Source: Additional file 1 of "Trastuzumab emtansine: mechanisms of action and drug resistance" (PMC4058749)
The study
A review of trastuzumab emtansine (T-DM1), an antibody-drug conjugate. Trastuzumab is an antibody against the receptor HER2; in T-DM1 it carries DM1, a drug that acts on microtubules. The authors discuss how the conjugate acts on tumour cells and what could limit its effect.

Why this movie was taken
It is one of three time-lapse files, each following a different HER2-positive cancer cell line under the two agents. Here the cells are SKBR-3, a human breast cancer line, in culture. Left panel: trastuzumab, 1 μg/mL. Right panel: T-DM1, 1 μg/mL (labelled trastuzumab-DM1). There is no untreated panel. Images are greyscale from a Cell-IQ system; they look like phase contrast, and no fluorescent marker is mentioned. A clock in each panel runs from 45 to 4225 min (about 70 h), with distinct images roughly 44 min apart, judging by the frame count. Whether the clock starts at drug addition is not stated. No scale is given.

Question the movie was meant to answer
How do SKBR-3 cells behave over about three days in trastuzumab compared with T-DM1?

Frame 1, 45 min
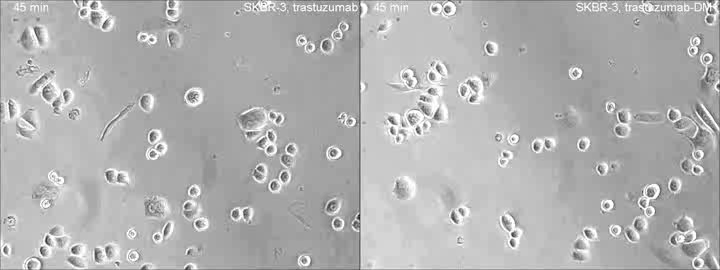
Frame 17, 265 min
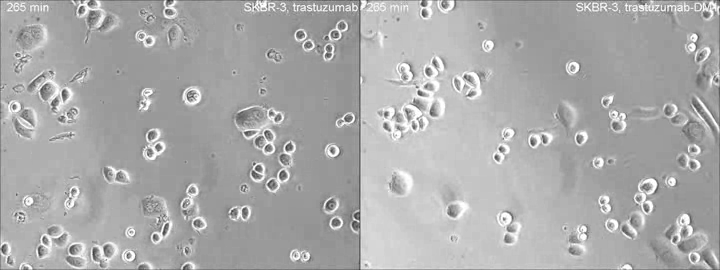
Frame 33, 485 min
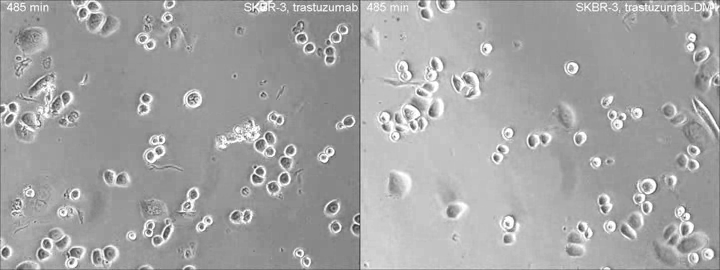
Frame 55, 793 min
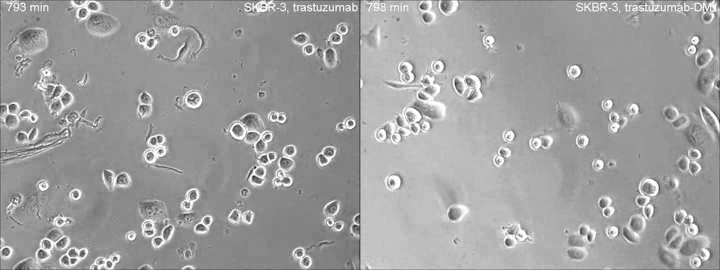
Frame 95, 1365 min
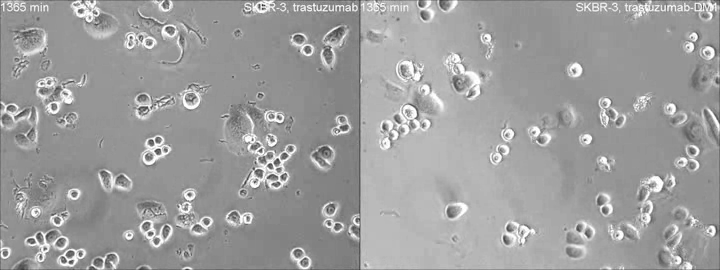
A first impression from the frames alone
The 'drifting' fibrous mass may be gathered and dragged by a very thin, motile cell. Seen: a dim granular patch with a bright round body at its margin is present from the start. The patch changes outline and position (rounded at about 1321 min, stretched with a long curved edge at about 2245-2509 min). Fibres stay gathered on or around it, and at 4137-4225 min they border a clearer area. A ragged three-part body close by stays in place for most of the movie, which argues against bulk flow moving everything. Inference: a broadly spread, nearly invisible cell pulls fibres and corpses along its surface. This challenges the notes' reading of drifting debris. Free debris held by weak contacts, or an out-of-focus floating mat, remains possible.

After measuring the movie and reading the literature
A nearly invisible cell seems to hold debris
At one spot in the trastuzumab culture, what looks like drifting fibrous debris is probably a very thin, spread-out living cell that wanders about while fibres and dead-cell remnants stay on it and are rearranged; that the cell itself pulls them is not proven.

The tests that would decide this, a membrane dye, a nuclear label and faster frames, cannot be run on the movie, and my attempt to follow fibres inside the patch mostly failed (5 of 33 seeds). What follows concerns one site.

Tumour cultures contain loose fibres and remnants of dead cells that float, land and move on. In the lower left of the trastuzumab panel, some of this material stays with a dim grey patch for 70 h. Is the patch debris or a cell?

The pixels favour a cell. The patch is visible by eye throughout 96 distinct images. After jitter was removed, its dark centre wanders over about 34 by 34 px and turns back, farther and deeper than the same tracker finds in four control windows, though one window with a large cell comes close. A refractile body circles it for 27 images. Nucleus-like rings are clear in 9 of 18 images chosen for zooming. Texture lasting a single image is 1.0%, against 5.6% in shuffled order. That shows persistence, but ordinary windows score alike, so it does not by itself prove a cell. Around the patch, 49 of 51 tracked points moved 8 px or less over 15 intervals, against bulk drift.

Other measurements are less kind. The patch's texture changes quickly, with correlation falling from 0.78 to 0.23 within eight images, so fibres are exchanged as well as rearranged. They are not concentrated on the dark centre. The fibre mass follows the centre in x (r = 0.86, p = 0.01) but not in y. Active pulling is therefore inferred.

Two details of the first reading change. The ragged body is not stationary: it moves about 20 px towards the patch and breaks up there, while a debris landmark stays still. And a dark arc at the patch's edge is probably optical, judged by eye because its correlation was weak.

One SNU-216 cell in S3 is equally faint with a clear nucleus, so thin cells do occur under these optics; neither other movie shows a fibre-hoarding one. A second faint site in the same SKBR-3 panel looks similar by eye.

The source paper's passages and three figures do not mention it. Nearest known are flat astrocytes that gather and drag corpses; beads carried by actin flow offer a mechanism. What remains new is a wandering version in an SKBR-3 culture, seen once. Its modest use is a warning that 'debris' may hide a living cell.

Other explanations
1. Debris held by weak contacts and moved by fluid currents: about 0.1. For: free fibres cross the field between images, turnover is fast, 44 min sampling cannot show the path. Against: persistence above shuffled order, reversals, rings, still neighbours.
2. Out-of-focus mat or optical ring: about 0.03. For: a probable optical arc lies at the right margin. Against: the dark centre moves about 34 px and fibre texture is sharp.
3. Stage jitter as whole cause: below 0.01. Jitter up to 5 px per image was removed; outside points then moved a median 2.2 px net over 15 intervals.
4. Neighbouring cells or a live round cell move the material: about 0.06. For: fibres bridge by eye to the upper-left cell and right-hand group; the round body could be alive. Against: material stays mid-patch.
5. The thin cell is a contaminating fibroblast or macrophage-like cell: cannot be excluded; a variant of the leading reading.

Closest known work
Nearest, opened: PMC3312890. Flat 'sunny side up' astrocytes adhere to floating corpses and debris, gather and drag them to the cell body in time-lapse. Same: a flat cell collecting corpses. Different: astrocytes that did not migrate, engulfment shown, no fibres, no cancer cell. Left as new: a wandering thin cell in an SKBR-3 culture holding fibres, N = 1, active pulling unproven.
PMC5299216 (opened): beads on a fibroblast lamellipodium move towards the nucleus by actin retrograde flow; a candidate mechanism.
PMC2518865 (opened): virus particles dragged along HeLa protrusions by retrograde flow; much smaller cargo.
PMC6695441 (opened): non-professional phagocytosis in normal lines, long described in cancer cells; uptake rather than holding.
PMC9632905 (opened by keyword; abstract): senescent tumour cells engulf neighbours; the keyword search found no SK-BR-3 or dragging.
PMC6199859 (abstract only): flattened multinucleate giant A549 cells after staurosporine.

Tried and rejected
- Greedy dark-spot tracker: jumped, median step 5 px; replaced.
- Next-image texture overlap: 0.80-0.98 in all windows, not discriminating.
- Raw one-image transience: biased by occupancy and did not separate the patch from ordinary cells; replaced by a shuffled-order null. Even so, the observed/shuffled ratio is 0.18 in the patch, 0.13-0.18 in four comparison windows including a supposedly open one, and 0.44 in open window C, so it shows persistence, not a cell.
- Whole-region phase correlation: replaced by local matches.
- Correlation test for the optical ring: weak, 0.17-0.38; the ring rests on the eye.
- Radial concentration of fibres at the dark centre: not found at the centre.
- Tracking fibres inside the patch: 5 of 33 seeds, too few to show direction.
- Drug link: not testable, no untreated panel.

